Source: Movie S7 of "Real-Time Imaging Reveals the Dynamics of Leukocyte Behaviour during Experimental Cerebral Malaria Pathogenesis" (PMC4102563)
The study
The authors use 2-photon intravital microscopy in living, anaesthetised mice to follow leukocytes inside brain blood vessels during infection with Plasmodium berghei ANKA. They identify the cell types by injecting fluorescent antibodies into the blood.

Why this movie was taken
It belongs to a check of those antibodies in a different tissue, the ear skin (dermis) of an uninfected Lysozyme-GFP mouse, where GFP (green) marks leukocytes including neutrophils. An Alexa647-conjugated isotype control antibody (5 µg, shown in red) was injected intravenously one hour before recording; companion movies use anti-Ly6C or anti-Ly6G. It is a single-panel time-lapse of one x–y plane. Drawn white lines outline the blood vessels. Scale bar 100 µm. The printed clock (hh:mm:ss) runs from 0 to 17.9 s, about 0.1 s per distinct frame; the paper instead states 1 frame per second, so the true time scale is uncertain.

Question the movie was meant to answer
Is any red antibody signal associated with the green cells in and around the vessels, and how do these cells behave during the recording?

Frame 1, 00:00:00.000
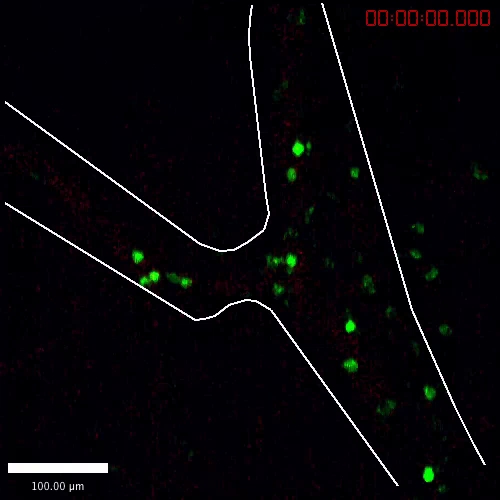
Leukocytes are travelling through, or resting against the wall of, a branched blood vessel in the ear dermis of an uninfected mouse. The Lysozyme reporter drives GFP in myeloid cells; in other work on such mice neutrophils are brightest, while monocytes and macrophages are usually dimmer. In skin venules, selectins on the endothelium let leukocytes tether and roll, and integrins can then arrest them. The many cells suggest a venule, though flow direction is not yet known.

The experiment tests whether an antibody with no intended target labels these cells anyway, for example through Fc receptors. If it does not, labelling by anti-Ly6C or anti-Ly6G can be credited to their antigens.

The isotype antibody forms a faint, grainy stream along the lumen, about four times brighter than its surroundings in the side branch. This is probably antibody still in plasma. The stream is only about 15–20 µm wide there, so the perfused lumen is much narrower than the drawn outline, which exceeds 70 µm for most of its length.

About two dozen compact GFP-positive cells, about 10 µm across, vary in brightness through GFP content or depth. Many sit in or beside this stream, including a small cluster in the side branch. Dimmer cells lie away from it, inside and outside the outline, perhaps in the dermis or an untraced vessel. No cell carries a distinct antibody coat. One frame cannot separate rolling from adherent cells.

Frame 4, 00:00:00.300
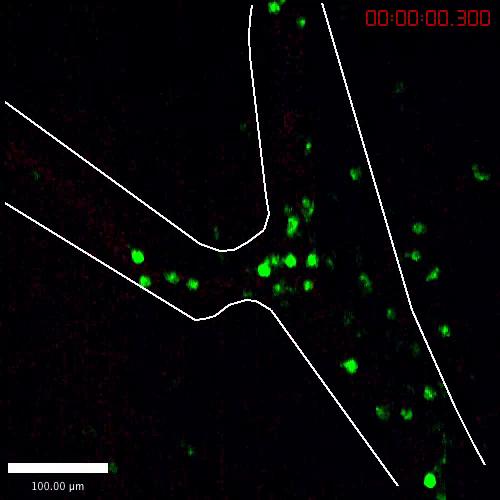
The venule now shows its flow direction: leukocytes from the upper limb and the side branch converge at the junction and continue into the lower limb, as expected of merging venules. One bright cell leaves the side-branch cluster and reaches the junction, covering roughly 30–45 µm per frame. That is about 300–450 µm/s by the printed clock but 30–45 µm/s at the paper's frame rate; the latter fits known selectin-mediated rolling, and probably the paper's timing is right.

Other cells stay put while these pass, including two in the side branch and one at the junction, so they are probably integrin-arrested; a neighbour in the side branch creeps only a few micrometres. In the lower limb, a cell held for one frame is then gone, and a similar cell appears downstream, suggesting a brief arrest and release. The cells outside the outline keep their places.

Neither moving nor stationary cells gain isotype signal, so nonspecific binding remains undetectable.

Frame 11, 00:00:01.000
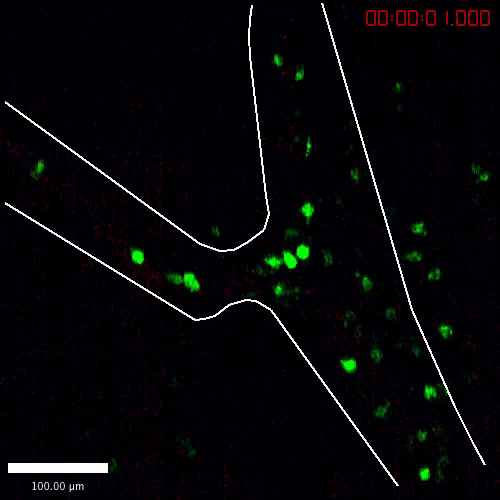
The venule is carrying leukocytes at several speeds at once, and individual cells switch between holding and moving. A bright cell runs down the upper limb to the junction, covering about 50–80 µm per frame, while two others in that limb advance only a few to about 25 µm per frame, speeding up and slowing along the way. Such stop-and-go travel fits selectin bonds forming and breaking as cells roll. The fastest cell may be barely bound, or rolling fast if the paper's timing holds.

In the side branch, a cell at the wall lets go and slides about 45 µm to join its neighbours, so at least one cell there was held only temporarily, not firmly arrested as I suggested. Another leukocyte enters behind it. A pair leaves the junction downstream, yet several cells there and in the lower limb hold on, probably by integrins.

No distinct isotype signal appears on either moving or held cells.

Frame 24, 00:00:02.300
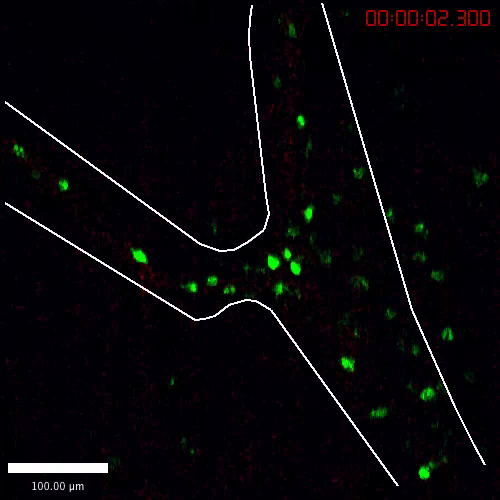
Leukocytes are shifting between attachment, slow rolling and release, and each cell does so independently, so the local adhesive bonds on each cell probably set its pace more than changes in flow. One bright cell lets go at the junction and enters the lower limb, covering about 34, then 13, then only 4–7 µm per frame, before it breaks away at 40–60 µm per frame and is carried downstream. It passes beside a cell that stays put throughout, as do several at the junction, which supports firm integrin adhesion for these.

In the upper limb, a cell nearly halts, then advances steadily at about 4–8 µm per frame, probably slow selectin rolling. A newcomer to the side branch slows and stops, while the group ahead spreads into three cells, one apparently moving on toward the junction. There, an elongated bright body resolves into two, probably touching cells drifting apart.

The isotype antibody remains faint and grainy in the lumen and outlines neither held nor rolling cells, so prolonged attachment has not produced detectable nonspecific labelling.

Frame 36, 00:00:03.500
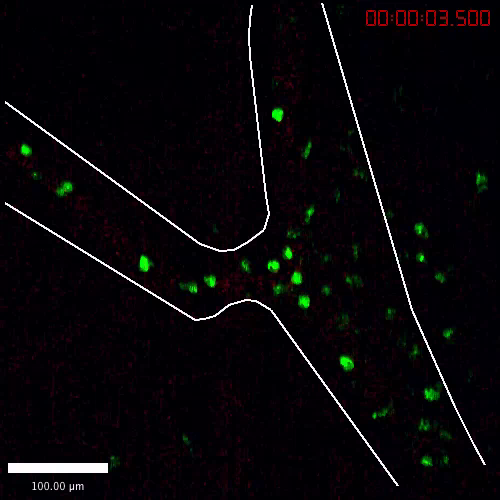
Leukocyte traffic continues through the venule while a resident population stays attached, so the endothelium is retaining some cells and letting others pass. A bright cell in the upper limb speeds up to roughly 20–40 µm per frame and passes a held neighbour on its way to the junction. Shortly after, two cells line up behind the long-held cell in the lower limb, then both leave their positions while it remains. Firm integrin adhesion probably explains its persistence, and it does not obviously block the cells behind it.

Attachment is graded: the bright cell at the side-branch wall and one in the junction group each move only about 10 µm across the whole interval. They may be crawling or rolling very slowly rather than fully arrested. Farther up the side branch, an arriving cell appears to stop beside a held one, so capture continues there.

The cells outside the outline keep their places. Isotype signal fluctuates faintly in the lumen, without outlining any leukocyte.

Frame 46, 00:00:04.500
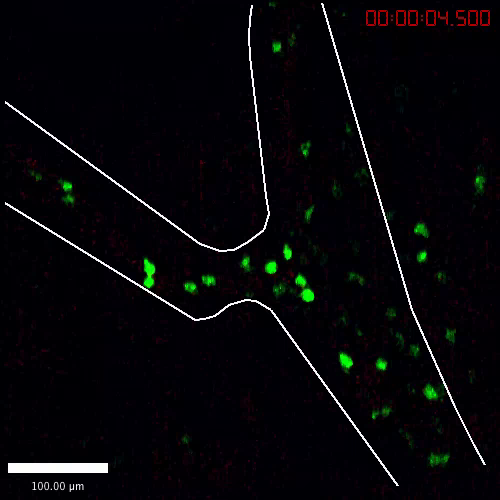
Rolling leukocytes are repeatedly coming to rest beside cells already held on the venule wall. High in the side branch, a bright cell holds for about three frames, then lets go, runs past a dimmer pair at roughly 20–30 µm per frame and ends against the wall cell, which itself creeps only about 8 µm. Such sites may be patches rich in selectin or integrin ligand; alternatively, held cells may catch passing ones through L-selectin and PSGL-1, as in other venules. Chance contact is also possible.

In the upper limb, a cell nearly halts, then leaves; soon afterwards a cell appears within the junction group, possibly the same one. A newcomer behind it also slows sharply. One junction cell departs and brushes past the long-held cell in the lower limb, while its neighbour creeps about 20 µm, probably slow rolling.

Even closely apposed cells show no isotype outline, so contact has not produced detectable antibody accumulation.

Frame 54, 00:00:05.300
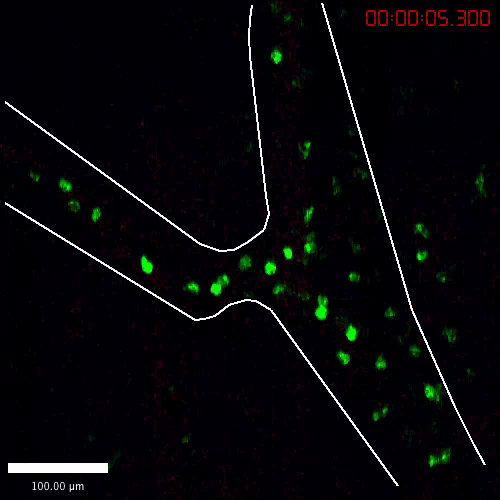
Endothelial adhesion keeps sorting the cells by stop-and-go capture, and the stops vary widely in duration. The cell that had come to rest against the side-branch wall cell leaves by the next frame, jumps about 22 µm, slows to a few micrometres per frame, then passes one held cell and reaches another. That cell shifts about 15 µm as it arrives, perhaps nudged or simply releasing. Contact therefore need not give lasting capture.

Conversely, a cell from the junction pair runs about 30 µm per frame into the lower limb, then stops abruptly and holds for the remaining frames, roughly 20 µm short of the long-held cell. This favours local endothelial ligand over cell-to-cell capture here, with integrin arrest probable. The long-held cell itself edges about 5 µm upstream. Flow cannot push it that way, so it is probably crawling on its integrins rather than simply stuck.

Meanwhile, newcomers in the upper limb and side branch travel about 30–45 µm per frame past held cells, which mostly keep their places. Flow thus persists while attached neighbours resist it. The isotype antibody remains faint plasma-like grain, with no coat on captured or released cells.

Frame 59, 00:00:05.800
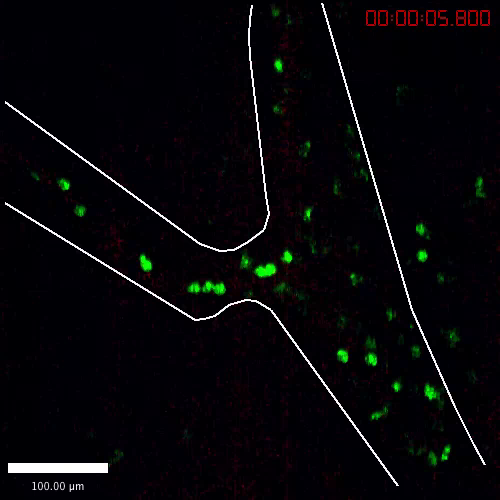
The captured cell in the lower limb has let go, so I was probably wrong to call its stop integrin arrest: about ten frames of holding look more like reversible capture. The pair behind it runs past both held cells without freeing either. Another cell then rolls from the junction, slowing from about 30 to 17–20 µm per frame, and touches it; by the next frame neither occupies that site. The collision may have broken its bonds, but coincidence is possible. A cell downstream also appears displaced, while the long-held cell remains.

Elsewhere contact coincides with slowing. A dim cell decelerates and settles against a held junction cell. In the side branch, another runs about 50 µm in one frame, slows beside the wall cell, then rolls on between two held neighbours. Contact thus has no single outcome; bond strength probably matters more.

The isotype antibody still coats no leukocyte, even those in contact.

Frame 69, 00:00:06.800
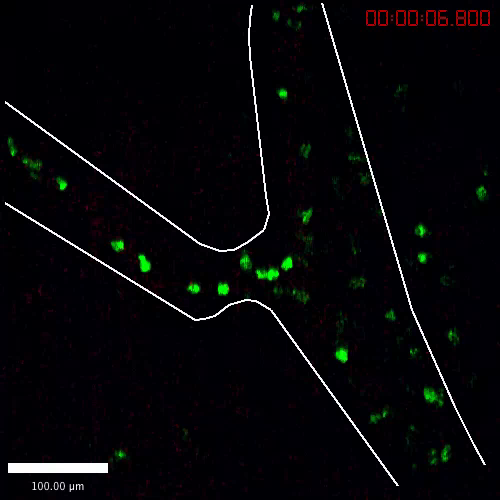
The venule wall captures a rolling cell in the side branch without any visible help from an attached leukocyte. This cell lets go of its upstream position, advances at roughly 6–12 µm per frame, then slows and holds about 30 µm short of the long-resident wall cell. Local endothelial ligand, or strengthening of its own bonds, probably explains the stop better than cell-to-cell capture.

In the upper limb, a held cell stays put while another runs past it at about 40 µm per frame, and only later moves off at about 3–8 µm per frame. The delay argues against a collision freeing it and suggests gradual selectin rolling. A fast cell also brushes the long-held cell in the lower limb and moves on without dislodging it, consistent with firm adhesion there. One junction cell creeps only 6–7 µm over the whole interval, perhaps crawling. Several dim cells enter the side branch late.

No captured or held cell gains an isotype coat.

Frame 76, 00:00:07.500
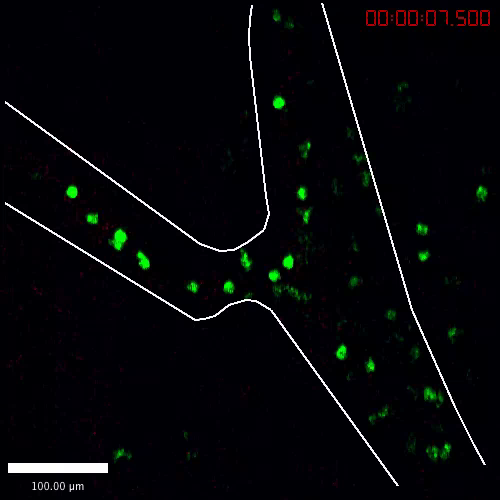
Leukocytes are queuing in the side branch behind the recently captured cell, which has kept its place. One of the new arrivals runs down to it at roughly 20 µm per frame, slows to about 6 µm per frame on reaching it and overlaps it, without freeing it or the wall cell beyond. Cell-to-cell bonds could slow the newcomer, but so could a shared patch of endothelial ligand. Two cells behind advance more slowly, about 4 to 15 µm per frame, so selectin drag probably acts before any contact.

In the upper limb, a bright cell speeds up from under 20 to about 55 µm per frame, as if shedding bonds to the wall. It passes a cell that creeps only about 10 µm in total. Flow here is therefore brisk, and adhesion is holding the slower cell.

One of the touching junction cells has gone; probably the same cell then skirts the long-held cell, which stays. No isotype coat appears on any leukocyte.

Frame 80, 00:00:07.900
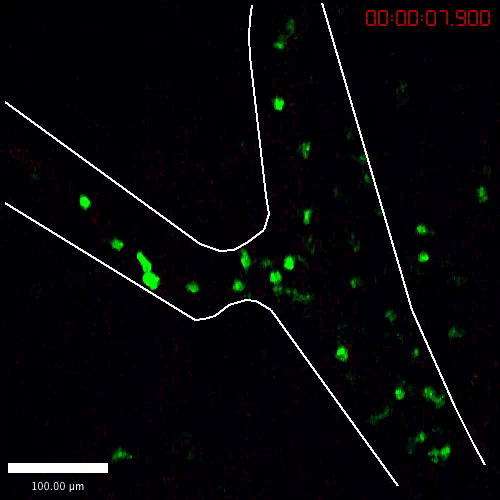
The side-branch queue breaks up as rolling cells overtake the recently captured leukocyte without freeing it. The overlapping cell runs on at about 20 µm per frame and piles up at the wall cell, then slips only about 5 µm per frame along its downstream side. The next cell speeds up from about 10 to nearly 30 µm per frame, passes the captured cell and merges with this cluster. "Queuing" was therefore only a brief slowdown. Two cells slowing at the same wall site could reflect a patch of selectin or integrin ligand, or bonds to the wall cell.

The last bright cell behind them slows progressively, from about 8 to 1 µm per frame, with open lumen ahead, so strengthening bonds to endothelium probably stopped it. Near the junction, another creeps about 10 µm, its grip perhaps loosening, while the long-held lower-limb cell stays.

Even crowded cells acquire no isotype coat.

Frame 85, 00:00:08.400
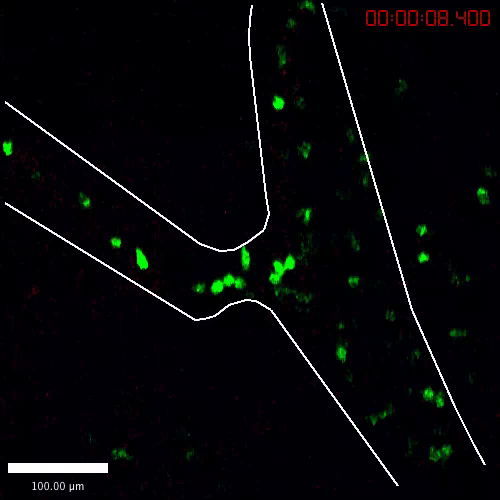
Weak, reversible adhesion gives way in the side branch. The two rolling cells that had piled up beside the wall cell let go within the same frame and run about 30 µm together, while the wall cell and the recently captured one behind it stay put, probably held by stronger integrin bonds. The pair then separates, so the two cells were touching rather than firmly joined. The leader decelerates from about 26 to 13 to a few micrometres per frame and stops against a held cell near the junction. The follower nearly halts beside another held cell, then rolls past it at 17–20 µm per frame. Each cell's own bonds with the wall probably set these different paces.

At the junction, a dim leukocyte edges forward about 15 µm and lodges between two held cells. Downstream, two cells leave at roughly 35–45 µm per frame, while the long-held cell remains. The last-stopped bright cell in the side branch keeps its place but dims, more likely a depth change than GFP loss.

Isotype signal still coats none of them.

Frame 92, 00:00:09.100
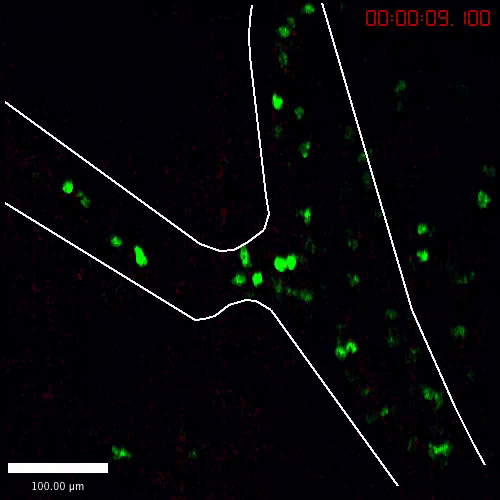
Several weakly held leukocytes release around the junction, leaving behind a core of firmly attached cells. The lower cell of the bright junction trio barely creeps at first, then lets go and accelerates, covering about 13 and then 28 µm in successive frames. Probably the same cell next appears beside the long-held lower-limb cell, roughly 60 µm on. Such acceleration fits selectin bonds failing faster than new ones form; its two former neighbours stay, probably held by integrins.

At the mouth of the side branch, the leader that had stopped against a held cell, and the dim cell behind it, both start creeping, then move at about 6–11 µm per frame. The row of four collapses into two distinct cells, though overlap hides which ones left.

Upstream, a newcomer slows from about 22 to 4–10 µm per frame while still 20–40 µm short of the held cell ahead, favouring drag from endothelial ligand over contact.

Neither held nor released cells show an isotype coat.

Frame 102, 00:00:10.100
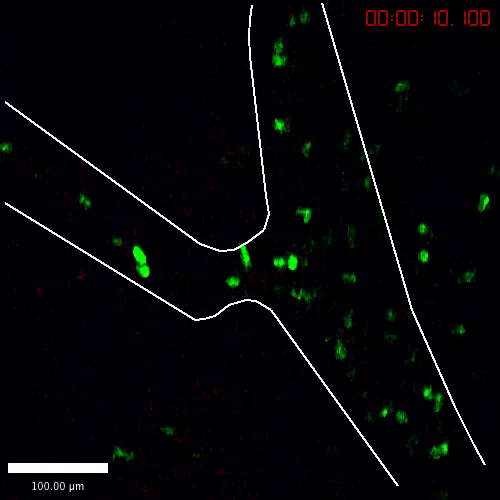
Adhesion at one spot on the side-branch wall again slows a passing leukocyte. The newcomer I described as slowing did not settle: it rolls past the upstream held cell without freeing it and speeds up to about 25–30 µm per frame. On reaching the long-resident wall cell it drops to roughly 2 µm per frame and ends as a separate body just downstream. This is at least the third cell delayed here, which makes chance contact less likely but still does not separate an endothelial ligand patch from bonds to the wall cell.

In the upper limb, a rolling cell stops beside a dim one and another draws up behind. Downstream of them, a bright cell holds almost still, then abruptly moves about 23 µm with no visible collision, probably because its bonds failed.

At the junction, a bright cell leaves at roughly 35–40 µm per frame, while its elongated neighbour and the long-held lower-limb cell stay.

None of these cells carries an isotype coat.

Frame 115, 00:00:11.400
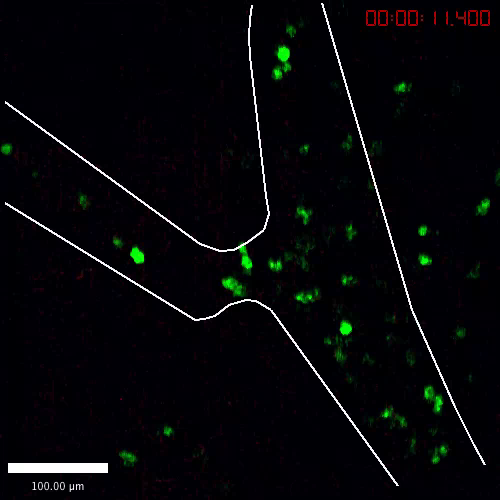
Transient adhesion keeps passing leukocytes along the venule from one holding site to the next. The cell delayed beside the side-branch wall cell lets go, covers about 25 µm in one frame, then rolls at about 13–17 µm per frame until it meets the held cell at the branch mouth. The two then stay together, so the wall site only slowed it. Contact or local ligand could explain the new stop.

The bright cell released in the upper limb accelerates from about 22 to 55 µm per frame past held neighbours, then decelerates to a few micrometres per frame and almost stops about 20–25 µm short of the long-held lower-limb cell. Endothelial bonds probably brake it. The brighter junction cell starts moving several frames after this passage, so a collision is unlikely to have freed it; its neighbour stays.

High in the upper limb, a bright newcomer creeps at about 2 µm per frame, suggesting very slow rolling, while a dimmer cell ahead of it speeds up and leaves.

None of these leukocytes gains an isotype coat.

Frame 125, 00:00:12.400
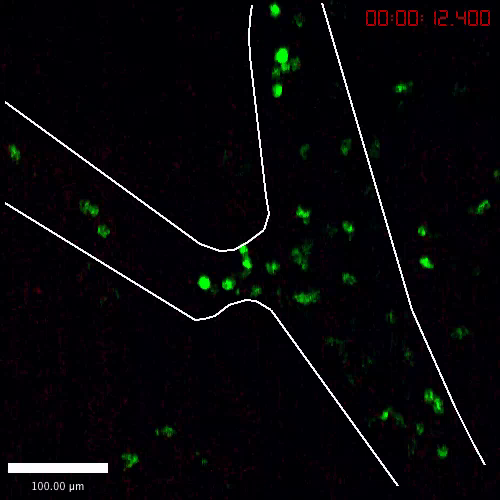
Attachments that had outlasted many passing cells now fail at two sites, so these leukocytes were held reversibly rather than permanently arrested, as I had suggested. In the side branch, a dim cell rolls past the long-resident wall cell, which holds for several more frames, then slips about 15 µm in each of two frames and runs about 40 µm in the next, closing on the held cell at the branch mouth. The delay makes dislodgement by collision unlikely; gradual loss of integrin bonds, leaving weaker selectin rolling, is a plausible cause. In the lower limb, the bright cell moves on, the long-held cell edges about 8 µm downstream, and its site is then empty; drifting out of focus is less likely but possible.

At the branch mouth, the recent arrival creeps about 15 µm past its neighbour, which stays, so contact only delayed it. In the upper limb, the bright newcomer has almost stopped while a neighbour slowly rolls away.

Neither released nor held cells show an isotype coat, even after long residence.

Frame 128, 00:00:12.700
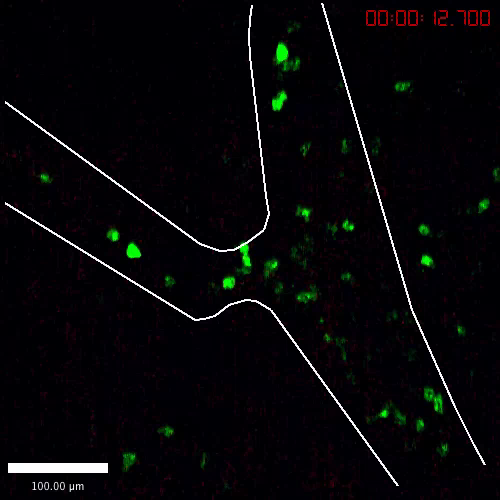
Leukocytes in the side branch release at about the same time but roll at different paces. The leader creeps about 12 µm, then runs nearly 50 and 24 µm in successive frames; the two overlapping cells behind it also move off and separate, one covering about 20–27 µm per frame and the other about 12–16. A local flow surge could start them together, but weaker selectin bonds on the faster cells better explain the spread, since cells at the junction stay put.

The former long-resident wall cell reaches the held cell at the branch mouth, overlaps it for one frame, and then only one cell of ordinary brightness remains there. The newcomer probably rolled on or left focus without freeing its neighbour.

In the upper limb, a cell rolls at about 15 µm per frame up to the nearly stopped bright cell, which does not budge. Farther down, a dim cell reaches a held one, which then shifts about 13 µm; collision or coincident bond failure could explain this.

Contact still produces no isotype coat.

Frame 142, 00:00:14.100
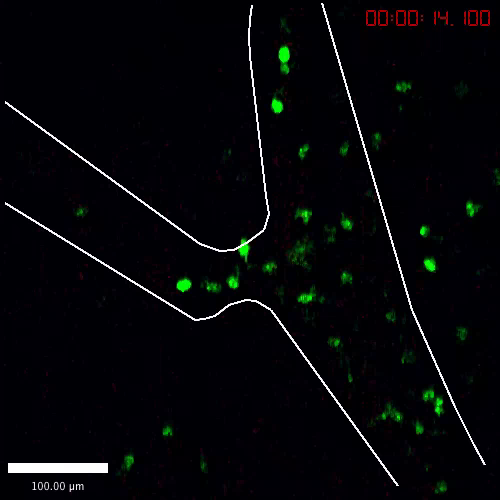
The side branch captures several rolling leukocytes in a row. The brightest covers about 45 µm in one frame, brakes to 13 and then 3 µm, and holds for the rest of the interval in open lumen, so endothelial bonds rather than contact probably stopped it. Ahead of it, a dimmer cell runs on to the held cell at the branch mouth and settles just behind it. A follower overlaps the bright cell without freeing it, then probably slips past.

Farther upstream, a dim cell that had held for about ten frames lets go without visible collision, jumps about 25 µm, then slows to about 9 µm per frame, consistent with selectin bonds re-forming. In the upper limb, a cell passes a held neighbour and probably accelerates to nearly 40 µm per frame.

Beside the branch mouth, an elongated leukocyte moves away from the antibody-bearing stream. Its lumen-facing tail retracts by roughly 10 µm while its front reaches across the drawn wall. This could be emigration, or crawling by a cell already outside the lumen; a tilted cell drifting through focus is also possible. Outside the outline, another elongated body shifts its mass from one end to the other, which resembles amoeboid movement, though two cells could look similar.

Newly captured cells acquire no isotype coat.

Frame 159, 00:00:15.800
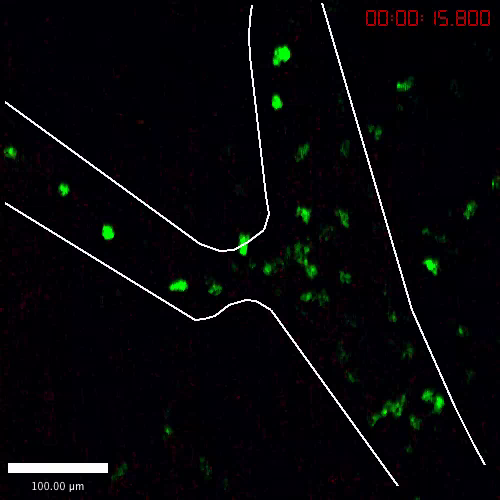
The side branch keeps capturing some leukocytes while releasing others, so attachment turns over without emptying the wall. The cell held at the branch mouth lets go about halfway through, although the neighbour settled behind it stays. Probably the same cell, now brighter, jumps about 22 µm, brakes to 4–7 µm per frame as it passes a held junction cell without freeing it, then speeds up through about 20 and 30 µm per frame into the lower limb. Upstream, an arriving leukocyte slows progressively from about 10 to under 1 µm per frame and stops some 90 µm short of the next cell, which favours endothelial selectin and integrin bonds over contact. A follower rolls in at about 12–22 µm per frame, slowing to 7–12.

The bright captured cell changes from round to elongated while holding, possibly as it flattens against the wall; an overlapping cell could look similar. The elongated leukocyte beside the branch mouth now straddles the drawn wall, its centre a further 5 µm or so from the stream, so it is still moving outward.

No leukocyte gains an isotype coat. Faint grain outside the outline is background, but the lumen stream remains nearly twice as bright, so some antibody is still in plasma.

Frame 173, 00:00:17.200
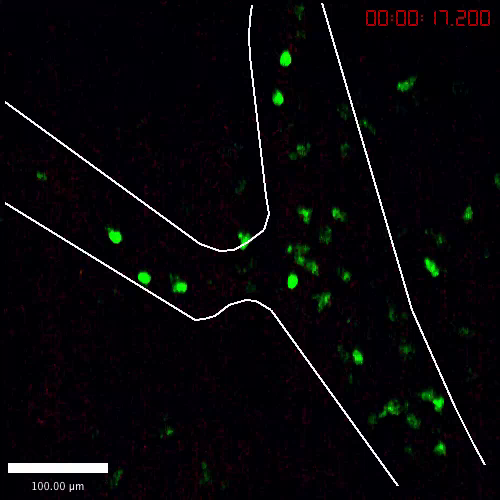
The side branch again converts rolling into brief capture and back, so its adhesive bonds delay these leukocytes rather than commit them. The follower brakes in open lumen about 60 µm behind the recently stopped cell, creeps at about 1 µm per frame for some ten frames, then lets go. Probably the same cell runs onto its neighbour and past it at nearly 50 µm per frame, while that neighbour continues only a slow creep. Selectin bonds failing together could produce this release. The neighbour that had settled at the branch mouth creeps forward and is then gone.

In the upper limb, a cell peels away from a held one and rolls past another without freeing either. A newcomer in the lower limb holds for about ten frames with no contact visible, favouring endothelial ligand; it stops close to where the long-held cell first sat.

The elongated leukocyte beside the branch mouth continues outward by a few micrometres, with most of its body now beyond the drawn wall.

No leukocyte gains an isotype coat. The grain strengthens late both inside and outside the vessel, so that rise is probably detector noise, but the lumen stays about 1.7 times brighter, as expected for plasma antibody.

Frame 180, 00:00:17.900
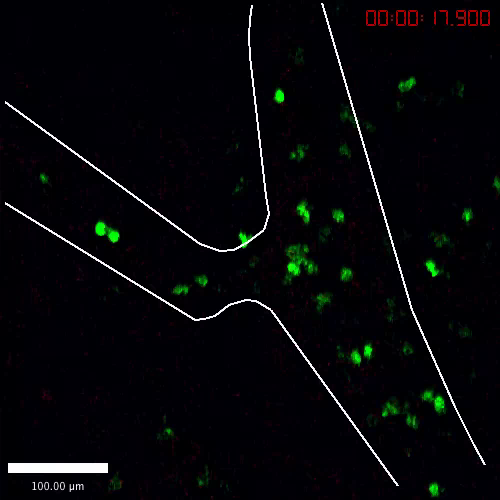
To the end of the recording, long attachment still ends in sudden release, and fast cells pass neighbours that stay attached. In the upper limb, the bright cell that had held its place for about 60 frames starts to slip, skims the held neighbour without freeing it and accelerates through about 33 and 55 to 75 µm per frame. It crosses the junction group, then brakes through about 50 and 37 to 20. Probably the same cell finishes beside a held lower-limb cell. No moving cell touches it before it goes, so its bonds probably failed on their own, integrins first, with selectin bonds then braking it.

In the side branch, a newcomer decelerates from about 44 to 30 to 13 µm per frame and ends touching the recently stopped cell. Braking began before contact, so endothelial ligand probably contributes. Ahead of them, the cell that had just overtaken is gone and the bright wall cell apparently lets go; two dimmer cells then hold about 20 µm apart, and overlap obscures whether it became one of them.

No leukocyte, rolling or held, ever gained a distinct isotype coat, so nonspecific labelling stayed below detection here. The companion movies must establish whether anti-Ly6C or anti-Ly6G does label these cells.

